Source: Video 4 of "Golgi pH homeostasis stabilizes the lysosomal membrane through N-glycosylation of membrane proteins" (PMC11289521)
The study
The authors use mouse embryonic fibroblasts (MEFs) lacking GPHR, an ion transporter known from earlier work to be involved in setting the pH inside the Golgi apparatus, to study protein N-glycosylation and the enzymes that carry it out.

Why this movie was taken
It is one of four photobleaching (FRAP) movies, covering two GFP-tagged glycosyltransferases in two cell lines. Here the cells are Gphr-/- MEFs carrying an empty control vector (the GPHR-deficient condition; the comparison line has GPHR-3xFlag put back). They stably express the sialyltransferase St6gal1 fused to GFP, a Golgi enzyme; the single grey channel is GFP. Part of the Golgi, an elliptical area, was bleached with a single laser pulse. Live confocal imaging, 100x objective, 37°C, one image every 15 s for 7 min. A clock in seconds is printed in the last frame (420 sec) but not in the first, which may be before the bleach (unsure). No scale bar is visible, and the bleached area is not marked in the two frames checked.

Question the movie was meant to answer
How does the GFP signal in the bleached part of the Golgi behave over time, compared with unbleached Golgi nearby?

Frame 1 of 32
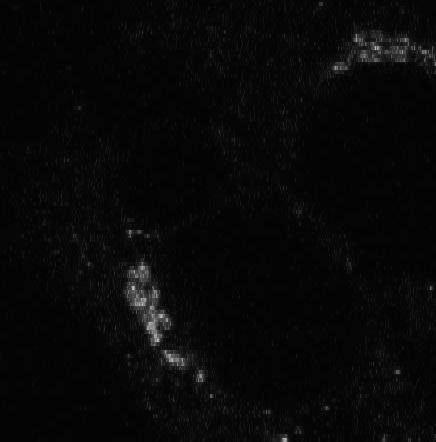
St6gal1-GFP marks the Golgi in at least two GPHR-deficient fibroblasts, each forming an uneven band along the edge of a dark, rounded area that is probably the nucleus. From other work, St6gal1 is a membrane-anchored enzyme of the late Golgi, where it adds sialic acid to galactose at the ends of N-glycans. It stays there through a balance of retention and vesicle recycling, and it can diffuse within cisternal membranes. GPHR normally helps keep the Golgi lumen acidic, so its loss may alter how the enzyme associates with partners or is retained, though this frame cannot show pH.

Bleaching destroys fluorescence but should leave the enzyme in place. Any recovery must therefore come mostly from unbleached St6gal1-GFP diffusing along connected cisternae or arriving in carriers, with probably little new synthesis in seven minutes. Enzyme held in large complexes, or in disconnected stacks, would return slowly.

For now both Golgi bands carry signal. The lower one is lumpy and breaks into separate pieces toward one end, either as distinct stacks or because connections lie outside the optical section. The scattered dots could be carriers or small Golgi elements. No bleached zone is evident, which fits a pre-bleach state but does not prove it.

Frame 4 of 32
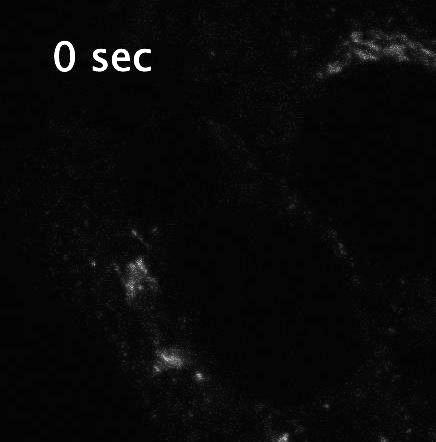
The laser pulse has destroyed the GFP fluorescence in the middle of the lower cell's Golgi, leaving St6gal1-GFP there at only about 5% of its earlier level, while the pieces on either side and the neighbouring cell's Golgi still carry signal. The pre-bleach image outlines the target: an ellipse over the thick middle of the band, with the upper piece above it and the lower piece just outside it. Loss confined to that area points to bleaching rather than the enzyme leaving or the ribbon drifting out of focus, and the cisternae and enzyme are probably still there, unlabelled.

The gap now separates two pools of fluorescent enzyme. The upper one was continuous with the bleached stretch beforehand, so enzyme could diffuse in from it along shared membrane. The lower piece was already set apart by a dim break and might supply enzyme mainly through carriers, unless connections lie out of plane. A thin, tubule-like element beyond the upper piece has changed shape, so nearby membranes remain mobile. Recovery cannot be judged yet; this is its baseline.

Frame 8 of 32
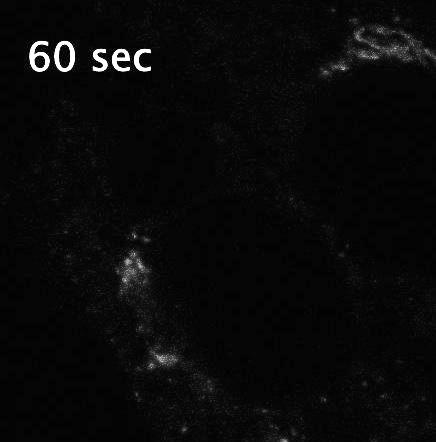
Unbleached St6gal1-GFP is beginning to re-enter the bleached stretch, but only a little: over the first minute a faint, patchy signal with one small spot builds between the two bright pieces, becoming noticeable from about 30 s and reaching roughly 12% of the pre-bleach level by 60 s. It is not piled up against either flank but spread fairly evenly along the stretch, with a dim break before the lower piece at 60 s. Such even filling leaves the route open: enzyme could enter through a narrow link and then spread quickly within the bleached cisternae, enter from membranes outside the optical section, or arrive in carriers. The spot could be a carrier or a small stack.

In other MEFs, slow return after partial Golgi bleaching has been used as a sign of poorly linked cisternae, because intact links let enzyme diffuse in quickly (PMC4058077). The weak early return here fits few links, but also enzyme held in complexes; this cell alone cannot tie either to GPHR loss.

The Golgi itself keeps remodelling. The compact dot beyond the lower piece spreads into a diffuse patch, and the neighbouring cell's unbleached ribbon opens into loops while staying bright, so imaging has caused no obvious fading there.

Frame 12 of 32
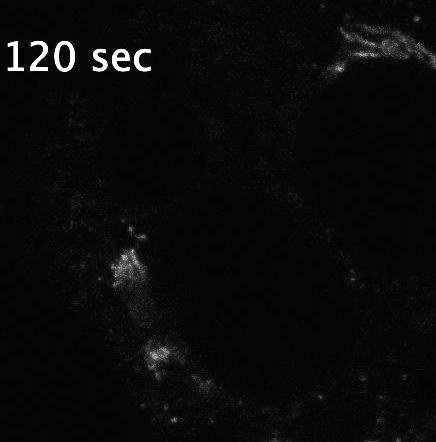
St6gal1-GFP keeps seeping into the bleached stretch, but slowly. By 120 s a faint, fairly even haze runs from the upper piece most of the way down the gap, at only about one seventh of the pre-bleach level, and it falls away at a dim break before the lower piece. The haze meets the upper piece without such a break, so that side is the likelier source, yet it forms a plateau rather than a gradient. Enzyme may therefore cross a restricted link slowly and then spread readily within the bleached cisternae; carriers or out-of-plane links could also fill it evenly. The small spot seen in the gap at 60 s is no longer distinct, so it contributed little lasting recovery. The gain is gradual and close to frame-to-frame variation, and a slight focus change could exaggerate it.

The upper piece keeps its bright puncta and becomes somewhat brighter overall, so it shows no visible loss of enzyme to the gap; its membranes may be gathering or moving further into focus. The lower piece changes from a wedge to a lobed shape, and the neighbour's loops open into roughly parallel strands. The Golgi membranes are therefore still mobile, so the slow refilling does not reflect a static organelle.

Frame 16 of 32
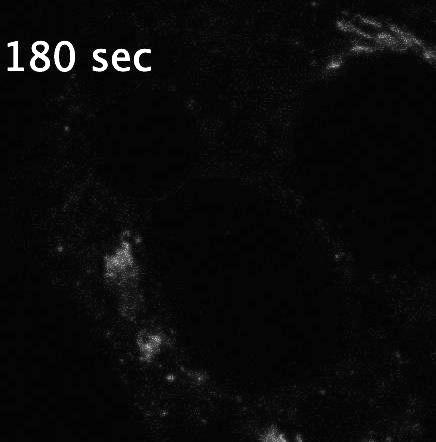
St6gal1-GFP makes only slight further progress into the bleached stretch during this third minute. The haze still runs down from the upper piece and remains far dimmer than both flanks, and the dim break before the lower piece persists, becoming a little shallower only at 180 s, when the haze also looks patchier. The flanking pieces keep about the same spacing, so the refilling is not simply the two ends closing over the gap. That supports slow enzyme exchange, probably along surviving membrane connections, with most of the enzyme moving little, whether held in complexes or limited by narrow links.

The lower piece rearranges into a ring-like cluster around a dimmer centre, so its cisternae are still remodelling. A compact spot beside it at 180 s may be a carrier or a small Golgi fragment, though its origin is not visible. Small dots in the cytoplasm change position between images, consistent with moving carriers, but none can be followed into the gap. A bright Golgi element at the lower edge, already partly in view before the bleach, comes further into view as the cells shift slightly, so it is not recovery.

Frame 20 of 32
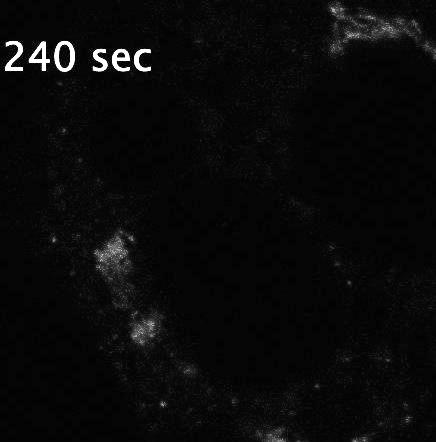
St6gal1-GFP is still refilling the bleached stretch slowly. Over this fourth minute the haze below the upper piece becomes a little better defined, but at 240 s it is still clearly dimmer than either flank, at under a fifth of the pre-bleach level. The clearest gain is at the border itself: the near edge of the upper piece brightens and lengthens into the gap. Enzyme may be refilling the bleached membrane closest to that piece, or unbleached membrane may be spreading into it; the image cannot separate the two. The lower piece shows no such extension, and a narrow dim break still separates it from the haze, which fits poor membrane continuity on that side.

At 240 s the lower piece shifts toward the upper one, so membrane movement accounts for part of the narrowing gap at that moment.

The lower piece loses its ring-like form and rounds into a compact cluster. The compact spot beside it is gone by 195 s, having moved or left focus, with no visible delivery into the gap. Other dots barely move, so not all are travelling carriers. The neighbour's parallel strands rearrange into a more looped network, while its signal persists.

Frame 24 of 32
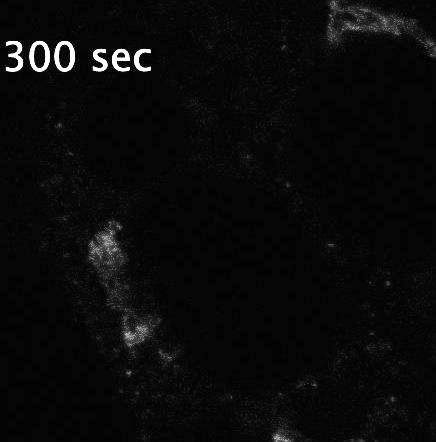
St6gal1-GFP in the bleached stretch brightens modestly during this fifth minute, from roughly one sixth of the pre-bleach level in the previous minute to about one fifth, and at 300 s the stretch is still clearly dimmer than either flank. The haze remains in contact with the upper piece, so enzyme there is probably still exchanging slowly along shared cisternae, with much of the pool moving little on this timescale.

Membrane changes more visibly on the other side. From about 255 s the compact lower piece opens into a loop around a dim centre, brightest at its far end, and its thin near edge now reaches the haze. The dim break noted at 240 s has therefore nearly closed, although the main bodies of the two flanks have moved apart again to their earlier spacing. This could be a new or restored membrane link, or merely stacks lying side by side. The small gain in the stretch coincides with the contact, but no surge of enzyme follows to show a working connection.

The dot beyond the lower piece becomes a short, irregular element. The neighbour's unbleached network persists, and both Golgis shift slightly together, probably through cell or stage drift.

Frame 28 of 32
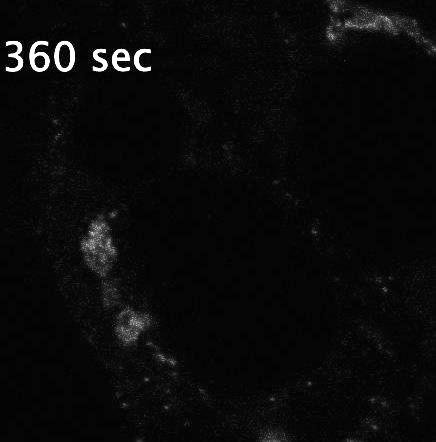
St6gal1-GFP gains no further ground in the bleached stretch during this sixth minute; it stays near one fifth of its pre-bleach level. At 345 s the stretch is a narrow strip meeting the upper piece, and by 360 s it is a small dim segment between two clearly brighter pieces. The upper piece now tapers to a sharp boundary with it, marked by a shallow dip, and the dim break on the lower side, nearly closed at 300 s, is open again by 345 s. The contact with the lower piece therefore did not last in this plane and brought no visible inflow. Narrow membrane links could restrict diffusion at both ends, or the links may have moved out of focus; slow exchange of enzyme held in complexes remains possible too.

The surrounding Golgi keeps remodelling. The lower piece closes from an open loop into a compact, lobed cluster, and the irregular element beyond it draws out into a thin, tubule-like strand by 345–360 s. A small knob beside the upper piece's far end stays close by, so it cannot be called a departing carrier. Such mobile membranes, with so little refilling, again suggest that Golgi movement alone does not mix the enzyme quickly.

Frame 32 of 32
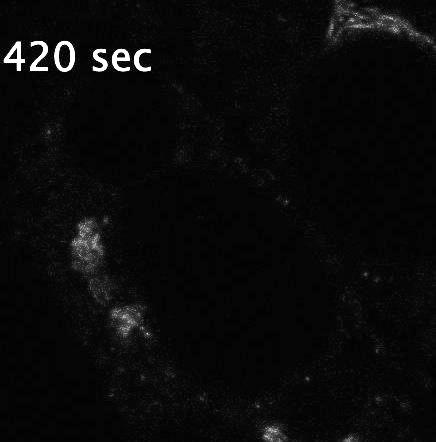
St6gal1-GFP ends the seven minutes with the bleached stretch only partly refilled. At 420 s it is a small, dim, rounded segment at about one fifth of its pre-bleach level, visible above background but clearly fainter than the pieces on either side, and it has not gained over this last minute. The neighbour's unbleached Golgi and both flanks are as bright as at the start or brighter, so imaging fade is not masking a large recovery; if focus has improved, the true recovery is smaller still. Most enzyme in this region has therefore probably not exchanged, because it is held in complexes or because few membrane links remain; this movie cannot separate the two, and linking either to GPHR loss needs the rescued cells.

At 390 s the segment lengthens into a strip that comes close to the lower piece, but a dim break still separates them, so no lasting contact forms there. The thin strand beyond the lower piece shortens to a bright knob beside it by 420 s, having retracted or left focus. The Golgi element at the lower edge looks brighter largely as the cells shift, not through recovery.

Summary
St6gal1-GFP is a sialyltransferase held in late Golgi membranes, so a bleached region can regain signal only as unbleached enzyme moves in along shared cisternae or in carriers. Before the bleach, the GPHR-deficient fibroblast's Golgi was a lumpy band beside the probable nucleus, already broken toward its lower end; an ellipse drawn on frames 2–3 marks the target in its middle. At 0 s the pulse had removed about 95% of the signal there, leaving bright pieces on both sides. From about 30 s a weak haze appeared, spread fairly evenly along the gap rather than graded from one side, with a dim break before the lower piece. It rose to about one fifth of the pre-bleach level by 255–300 s and then levelled off. From about 180 s the upper piece's near edge brightened and lengthened into the gap. The lower piece went from wedge to ring, cluster, loop and back to cluster, touching the haze briefly near 300 s. The neighbouring cell's ribbon rearranged while staying bright. The membranes thus kept moving while the enzyme exchanged slowly.

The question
The bleached Golgi recovers slowly and only partly: roughly 5% of its pre-bleach signal at 0 s, 12% at 60 s (frame 8), 14–18% by 120–240 s (frames 12 to 20), and about 20% from 255 s to 420 s (frames 21 to 32). Unbleached Golgi did not fade; the flanks and the neighbour became slightly brighter, perhaps through focus, so fading does not explain the shortfall. The movie answers clearly for the direction and incompleteness of recovery in this one region. The percentages are estimates from a moving, single optical section, not a mobile fraction. In the study's matching movie of one GPHR-restored cell, the same enzyme regained nearly half of the lost signal, but that bleach was shallower and the ribbon was continuous on both sides. Whether GPHR loss causes the slow exchange needs many cells of each line.

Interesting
1. The haze met the upper piece without a break but was separated from the lower one, so the bleached cisternae may have been linked mainly on one side. Its even brightness suggests slow entry followed by quicker spreading inside, though out-of-plane links or carriers could look the same. Low to moderate confidence. Photoactivating St6gal1 in each flank, followed by electron tomography, would test this.

2. The centres of the two flanks ended about as far apart as they began, with a brief approach at 240 s, yet the dim gap shortened because the upper piece lengthened into it. Bleached membrane beside that piece may have refilled well, or unbleached membrane may have spread over it. Sure of the lengthening, unsure of its cause. A second, unbleached Golgi membrane marker imaged in z-stacks would allow signal to be measured per membrane area.

3. The lower piece's near edge reached the haze by 300 s, but the break reopened by 345 s and no surge of enzyme followed. The stacks may have touched without fusing, or the enzyme may be held in complexes. In other MEFs, lost links between cisternae slowed recovery of a cis-Golgi protein although the ribbon looked normal (PMC4058077), so appearance alone cannot settle it. Low confidence. Bleaching one flank repeatedly while watching the other, alongside a freely diffusing lumenal reporter, could separate missing links from retained enzyme.

